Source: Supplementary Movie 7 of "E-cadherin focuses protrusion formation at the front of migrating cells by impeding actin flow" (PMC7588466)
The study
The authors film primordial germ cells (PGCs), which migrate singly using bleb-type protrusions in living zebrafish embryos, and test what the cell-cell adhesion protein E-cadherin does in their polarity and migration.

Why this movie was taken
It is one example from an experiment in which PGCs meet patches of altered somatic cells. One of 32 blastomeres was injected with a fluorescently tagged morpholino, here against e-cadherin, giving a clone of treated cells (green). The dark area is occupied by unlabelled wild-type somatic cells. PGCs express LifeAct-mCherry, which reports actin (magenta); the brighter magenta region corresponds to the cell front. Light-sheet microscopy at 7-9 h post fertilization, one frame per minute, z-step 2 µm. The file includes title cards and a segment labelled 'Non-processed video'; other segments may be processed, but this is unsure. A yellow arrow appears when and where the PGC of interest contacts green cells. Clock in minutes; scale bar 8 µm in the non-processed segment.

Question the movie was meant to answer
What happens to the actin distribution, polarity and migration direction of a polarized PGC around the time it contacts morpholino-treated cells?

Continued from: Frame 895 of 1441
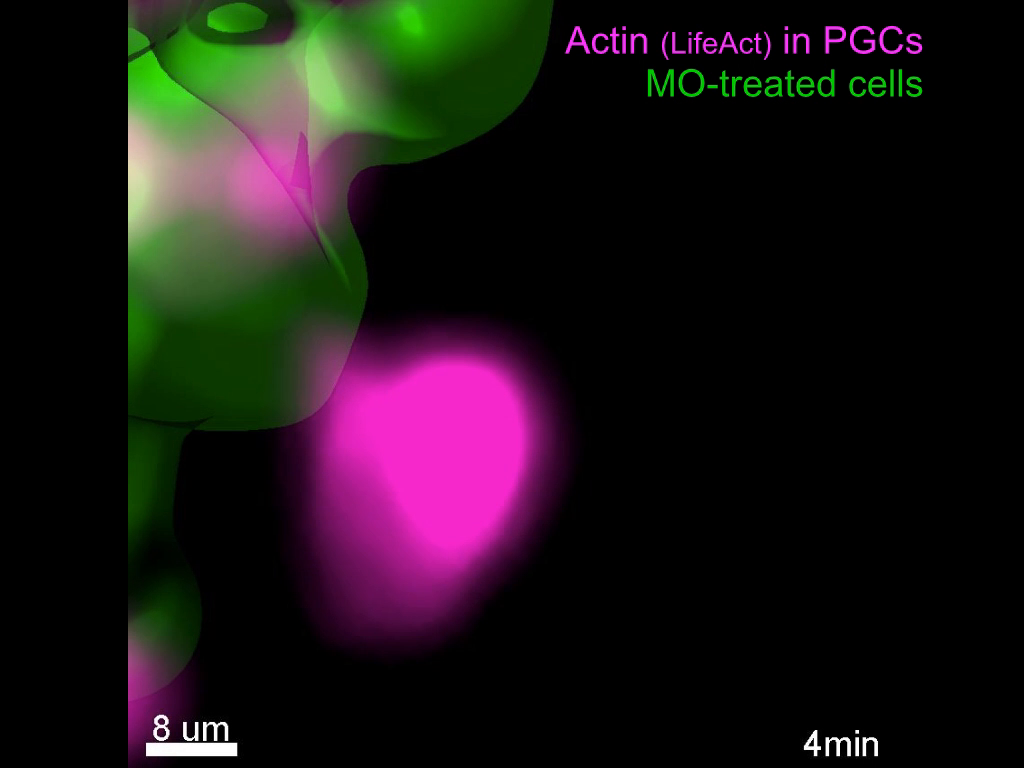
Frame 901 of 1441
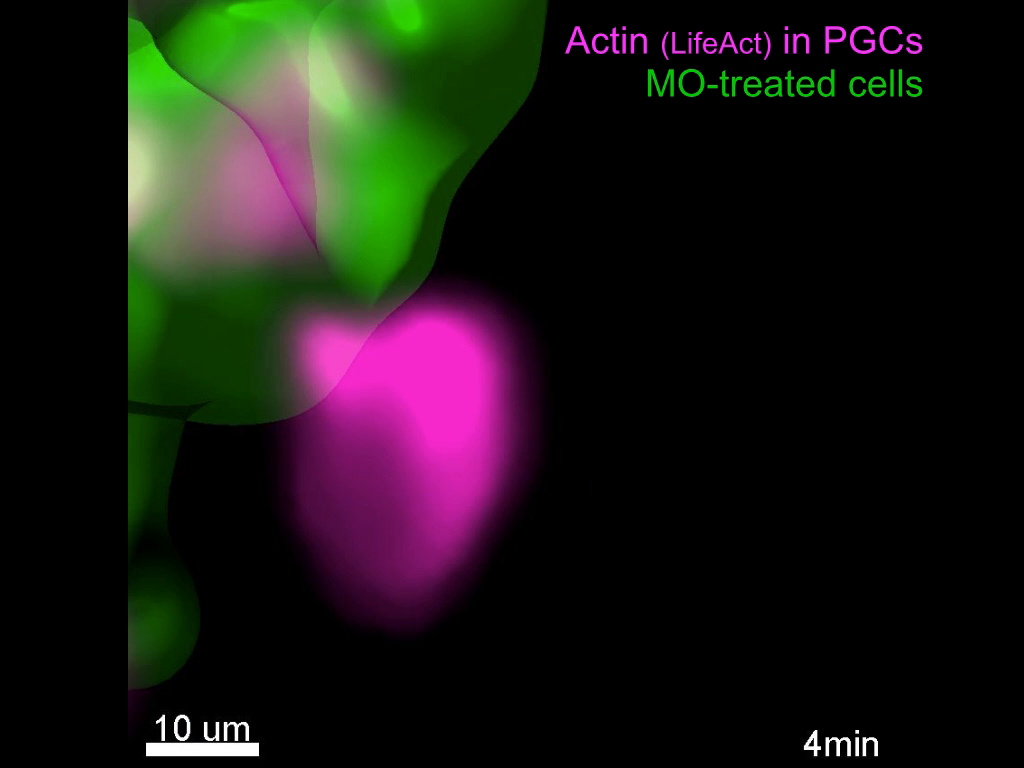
The PGC stays polarized in the first minute after contact and keeps moving forward, but it reorganizes its front actin. The volume now truly advances to 4 min, confirming that the clock label had changed first. The front and rear each advance by about 2-3 µm, so the cell body is being carried along.

The shoulder touching the treated cell now has LifeAct almost as strong as the main front. This supports the idea of a young bleb regaining its actin cortex, and shows that contact did not suppress actin there. At the same time the strongest LifeAct zone shrinks by nearly half, from roughly 160 to 90 µm², as it narrows and shifts forward and the clone-facing flank behind the shoulder dims. Treated-cell signal does not fall alongside, so general dimming is unlikely. The front is now two-lobed, perhaps through local assembly in the shoulder, although saturation hides how much actin moved. Whether contact caused the loss cannot be told from one step.

The treated cells also changed: the notch beside the PGC has filled, bringing the clone up to its main front.

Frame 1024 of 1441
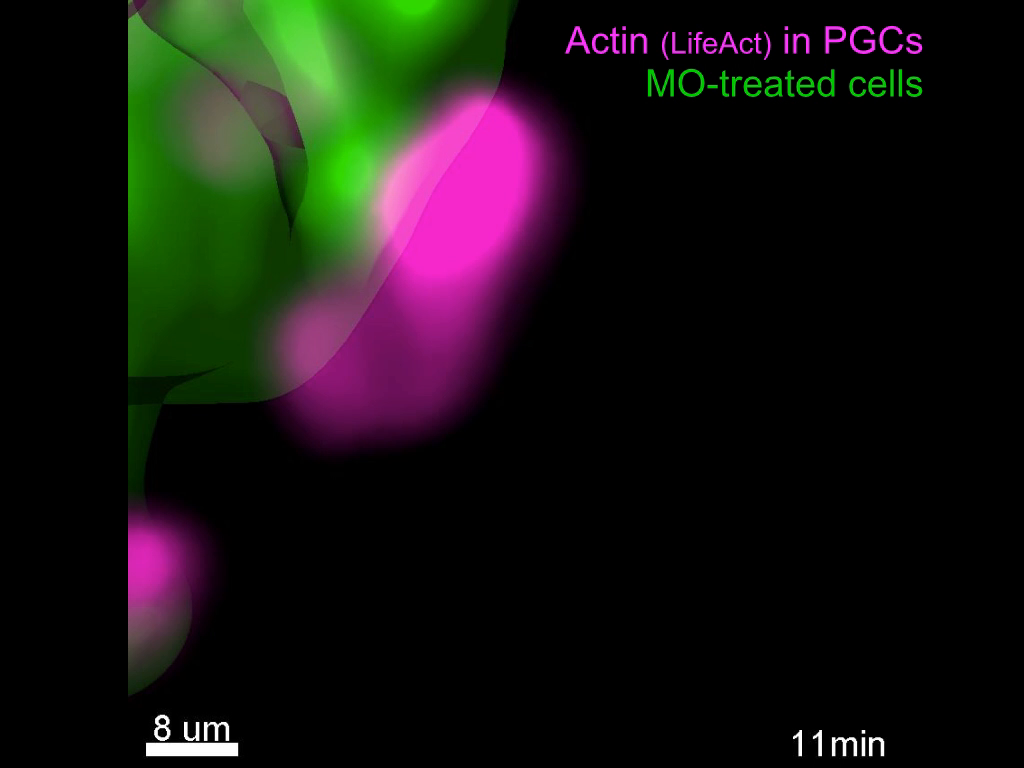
The PGC keeps one dominant actin-rich front and migrates along the clone's border, consistent with "No reaction". From 4 to 11 min its front advances about 17 µm and its centre about 14 µm, only 1-2 µm of which could be clone drift, and the cell lengthens from about 28 to 34 µm. Progress is stop-and-go: the front gains about 4 µm by 5 min, stalls between 6 and 7 min, then the whole body steps 4-5 µm by 8 min, pauses again to 9 min, and the front surges about 4 µm between 10 and 11 min. The stall coincides with the smallest strong LifeAct zone, about 60 µm², which regrows to 100-120 µm² from 8 min. Front actin and traction therefore weaken together and recover, perhaps an ordinary cycle.

The touching shoulder does not become a second front. Its LifeAct is weaker by 5 min, and it stays near the same treated cell while the body passes, perhaps outcompeted by the main front.

The clone edge ahead withdraws around 7-8 min, returns by 9 min, and by 10-11 min the cap overlaps it in projection without fading. Wild-type cells along the opposite flank probably still supply E-cadherin grip, so the PGC is skirting the clone.

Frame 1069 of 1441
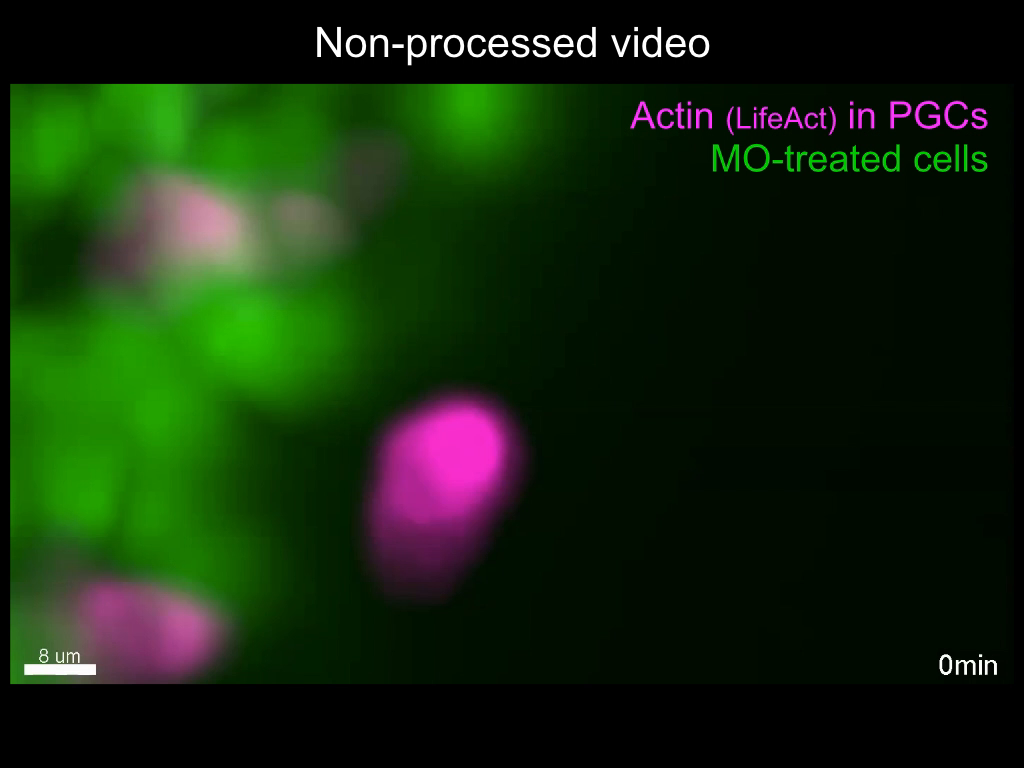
The PGC is back at 0 min, before contact, because the authors now replay the sequence without processing; it has not retreated or reset its polarity. The processed sequence had ended with the cell still polarized at 11 min, so nothing later is known about its fate.

The unprocessed signal confirms that its polarity does not come from the surface rendering. LifeAct forms a cap roughly 9 µm wide at the front of a cell about 24 µm long, then drops through an intermediate zone to a dim rear. The cap already sits toward the flank away from the clone, so that tilt preceded contact and is not a reaction to it, although the cap still looks saturated.

The clone now resolves into rounded treated cells with diffuse edges. The nearest bright one lies roughly 6-8 µm from the PGC, but dim haze reaches closer and could be blur or a weakly labelled cell, so the moment of contact remains approximate.

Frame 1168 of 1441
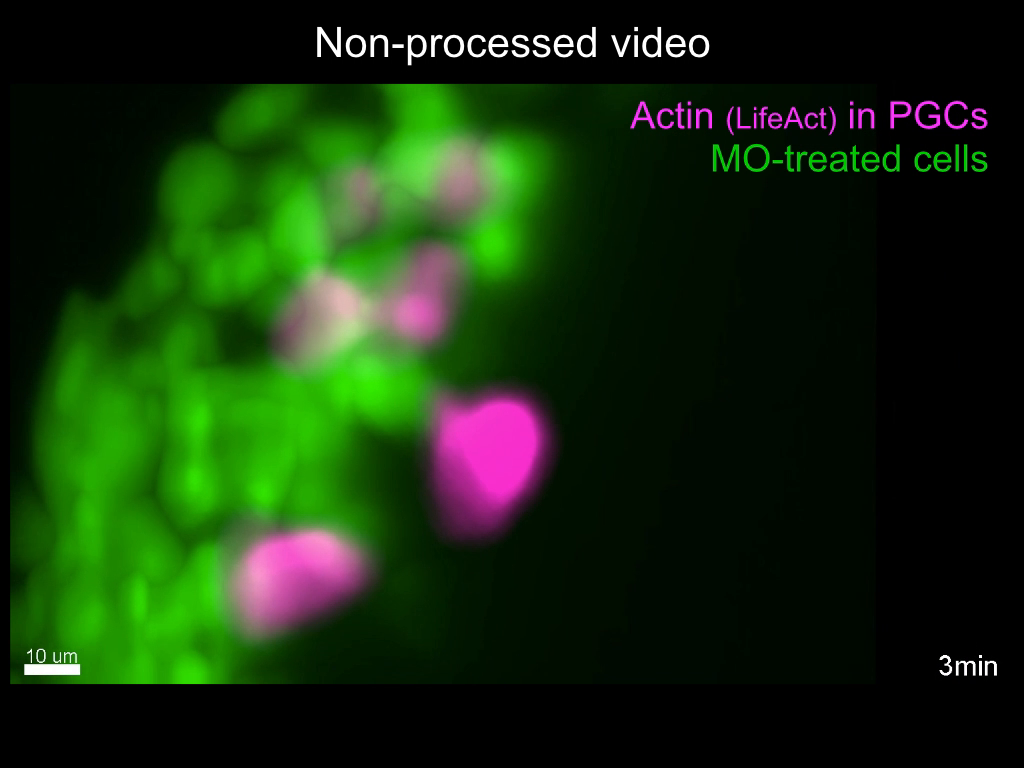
The unprocessed replay confirms that the PGC reaches the clone with its actin polarity intact. Before contact, the strong LifeAct cap lengthens rearward into a wedge over about a minute, while the rear stays dim. This happens among wild-type cells, so it is not a reaction to treated cells. New actin assembly or retrograde flow could produce it, but other PGCs brighten over the same minutes, so part of the apparent growth is probably a rise in imaging signal.

The shoulder is real signal too. It first appears dim on the clone-facing flank, then gains LifeAct and extends to the edge of the nearest treated cell, which brightens but hardly moves, so the PGC itself closes most of the gap. Its tip is now pointed, whereas a free bleb is usually round. My young-bleb reading is therefore less certain: the tip could be squeezed between neighbours or held by remaining adhesion.

From then on the PGC is held at 3 min and only the view widens. A second PGC at the clone's edge also shows uneven LifeAct, but one time point cannot reveal its heading.

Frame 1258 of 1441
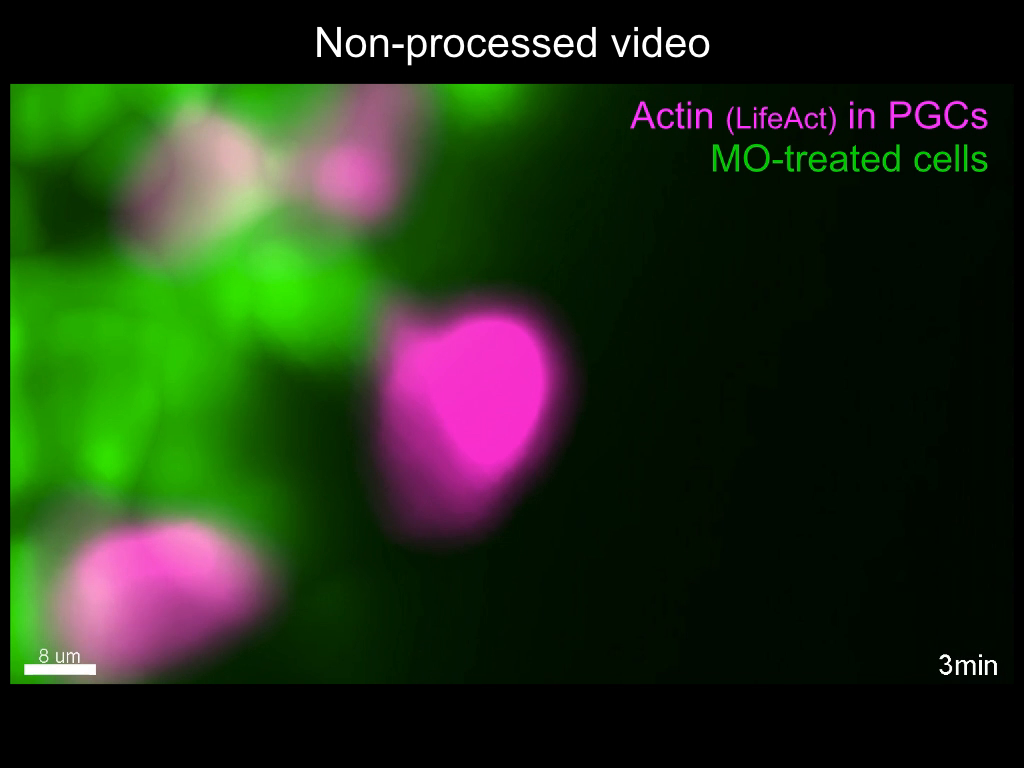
The PGC is still at first contact with the treated clone. The clock holds at 3 min while the volume is turned and enlarged, so neither its polarity nor its heading has had time to change.

Without processing, the tapered LifeAct shoulder still points at the nearest treated cell and reaches its edge as the view turns, so the contact is probably not just two cells lined up at different depths. Up close, however, the two signals only meet through their blurred edges. My earlier estimate of up to 5 µm of overlap was probably inflated by the rendered clone surface; the PGC may barely be touching E-cadherin-poor membrane. Its saturated actin-rich wedge stays on the side away from the clone in every view, probably bordered mostly by wild-type cells.

The presumed PGCs within the clone change their apparent LifeAct pattern as treated cells pass in front of or behind them, so their polarity cannot be judged here.

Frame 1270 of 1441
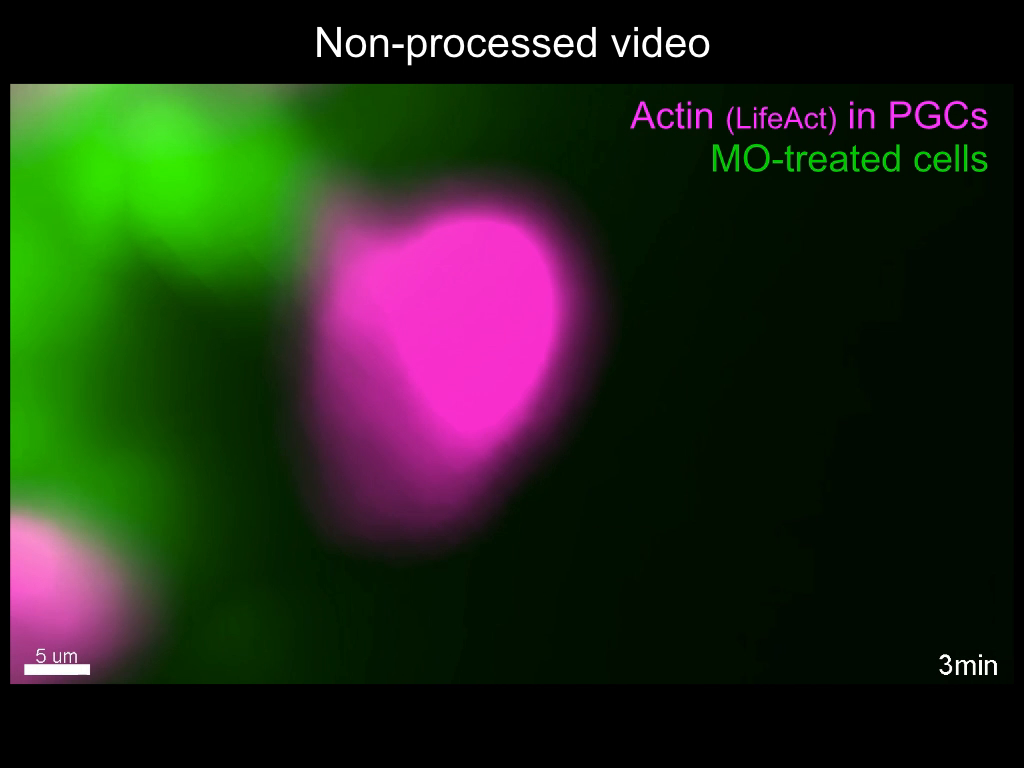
The PGC is still at the instant of first contact. The clock stays at 3 min and the cell enlarges only in step with the scale bar, remaining about 28-29 µm long including blur, so it has neither advanced nor repolarized.

The closer view does strengthen the case for polarity at contact. The main actin-rich wedge is saturated, so its sharp edge may be only a display limit, but the clone-facing flank is dim enough to read. There LifeAct falls smoothly from the shoulder to the rear, so the front-to-rear gradient does not depend on the saturated zone, although a thinner rear could add to it.

Behind the shoulder, a dim gap of very roughly 10 µm separates this flank from the treated cells, enough for perhaps one wild-type cell. The PGC therefore probably touches E-cadherin-poor membrane only at the shoulder tip, unless weakly labelled treated cells account for the haze in the gap.

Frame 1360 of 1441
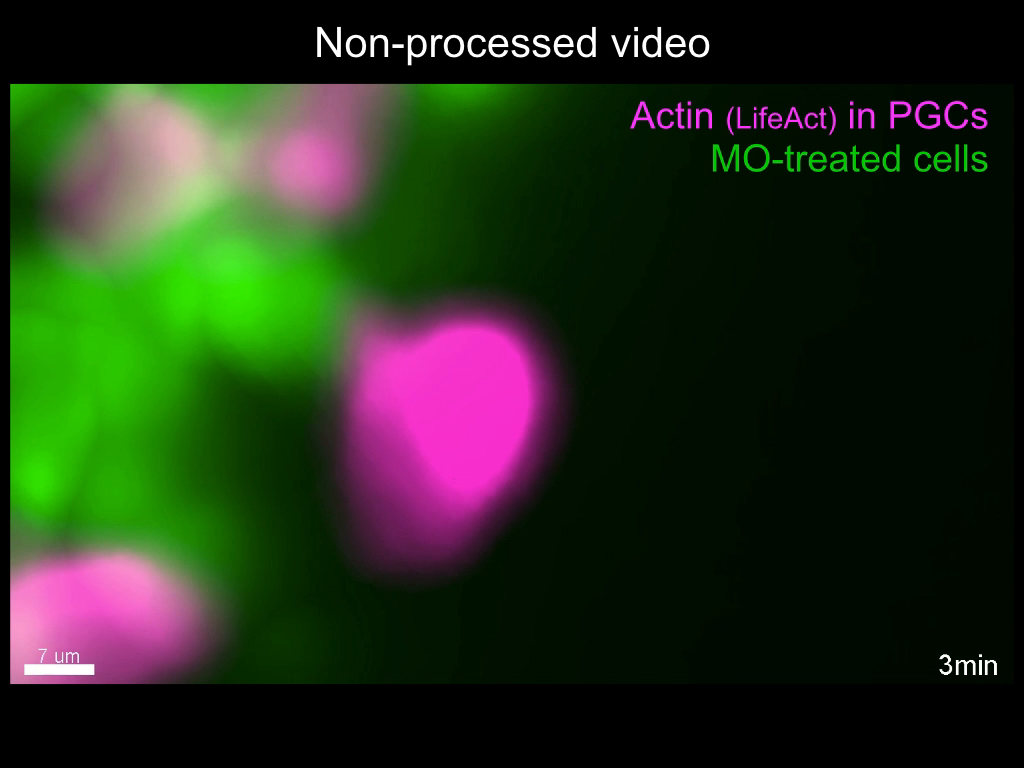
The PGC is still at first contact with the clone. The clock holds at 3 min while the view enlarges and then widens, and the cell remains about 29 µm long including blur, with the same actin-rich wedge, dim rear and narrow shoulder at the treated cell's edge. Nothing here can count as a response to E-cadherin loss in its neighbours.

The wider view gives unprocessed support for what lies ahead. Treated-cell signal reappears roughly 20 µm beyond the front, but only faint haze fills the space between, so wild-type or weakly labelled cells could occupy it. The clone lobe in the processed view was therefore probably real, though its sharp border was not.

Several other LifeAct-positive cells, presumably PGCs, lie in or beside the clone, so this is not the only germ cell near treated neighbours. Their signal is uneven, but treated cells overlie some of them and no time passes, so neither their polarity nor their movement can be judged.

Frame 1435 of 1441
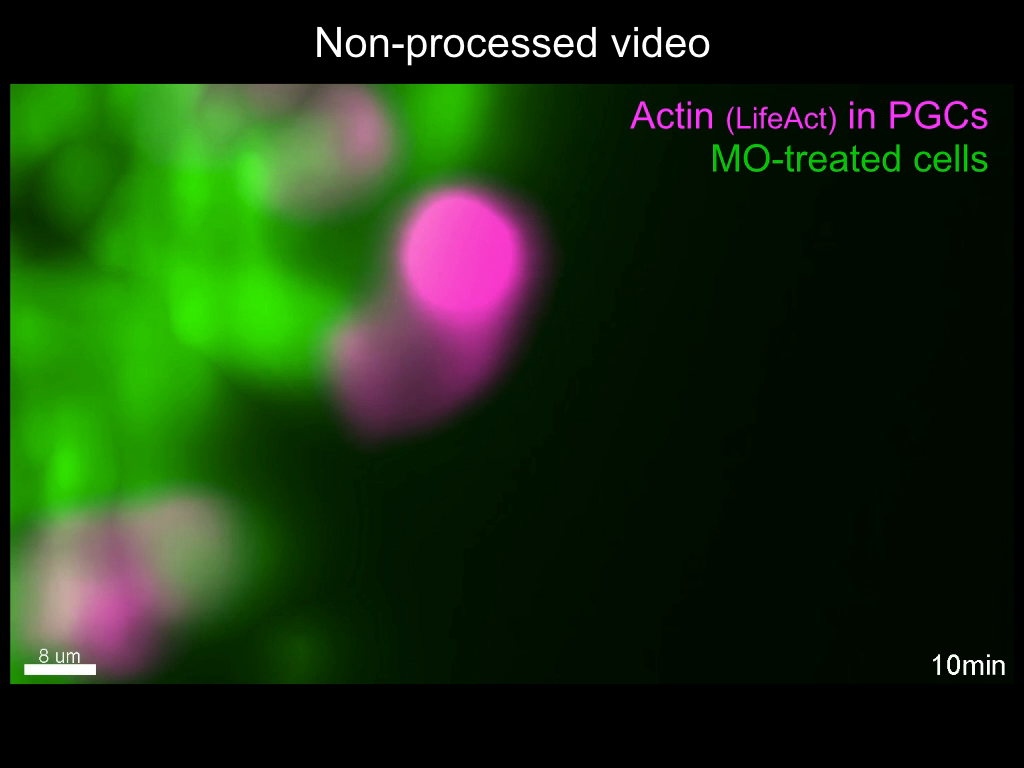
The PGC keeps one dominant actin-rich front through contact in the unprocessed data too, supporting "No reaction" in this cell. From 3 to 10 min its front advances roughly 15-18 µm and its rear 12-16 µm past the touching treated cell, in steps separated by a stall between 6 and 7 min, so the whole body is carried forward and traction persists.

LifeAct in the shoulder peaks at 4 min and is weaker by 5 min, while the main front shrinks to its smallest, a rounded cap, at 6-7 min and then regrows. A streak along the clone-facing rear flank at 7 min fades by 8 min, and a smaller spot appears there at 9 min and fades by 10. These may be short-lived cortical actin assemblies that never take over from the front. From 9 min the cell bends, its front angled slightly back toward the clone while its rear remains beside the treated cell: a modest steering change without repolarization.

By 10 min treated-cell signal beside the cap has strengthened again and overlaps its clone-facing flank in projection, although depth and blur leave touch uncertain, while the opposite flank stays dark. Wild-type cells probably still support much of the front, leaving the effect of fuller contact untested here.

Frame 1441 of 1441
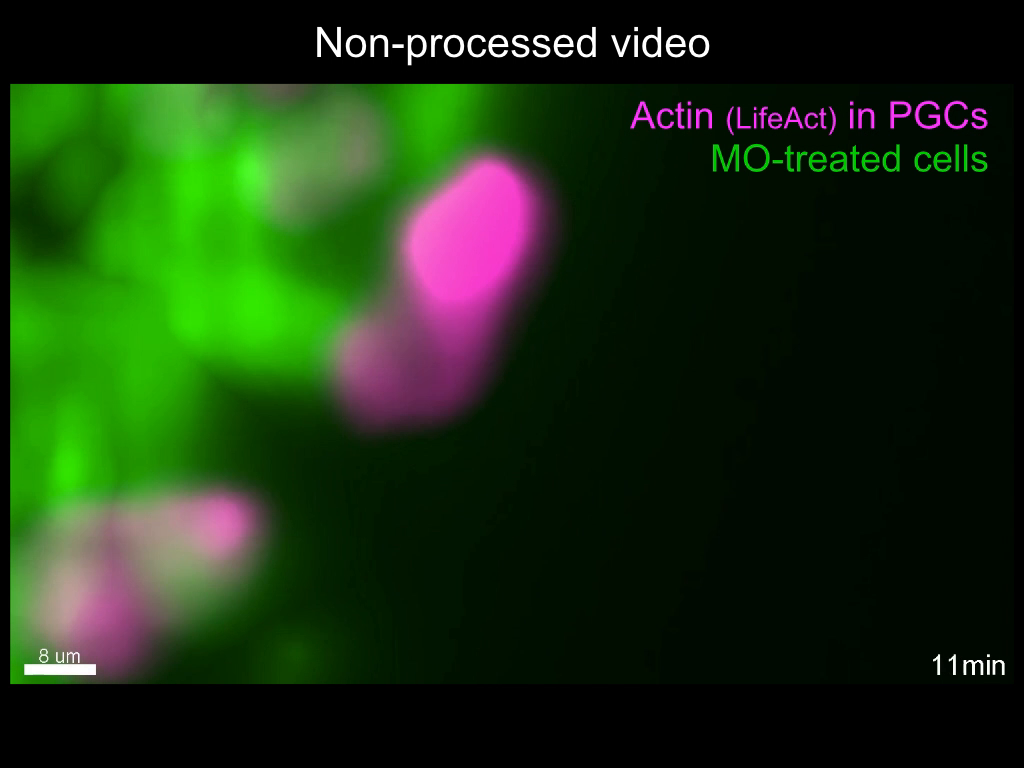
The PGC renews its advance from the same actin-rich front, so its polarity persists to the end of the recording, 8 min after contact. Between 10 and 11 min the rounded LifeAct cap stretches into a wedge about 15-16 µm long, and its tip advances about 4 µm. The rear follows by less than 1 µm and stays beside the treated cell, so the cell lengthens rather than carrying its body along. The new tip forms on the side of the cap away from the clone, perhaps as a fresh bleb gaining actin, so the bend toward the clone that I called a steering change was brief.

A neighbouring presumed PGC at the clone's edge builds a LifeAct focus at its end facing wild-type territory and extends by roughly 3-4 µm, while another, among the treated cells, dims. Depth could contribute to both changes.

"No reaction" therefore fits this cell, but one PGC skirting a border with limited contact cannot show that neighbours' E-cadherin is dispensable for polarity.

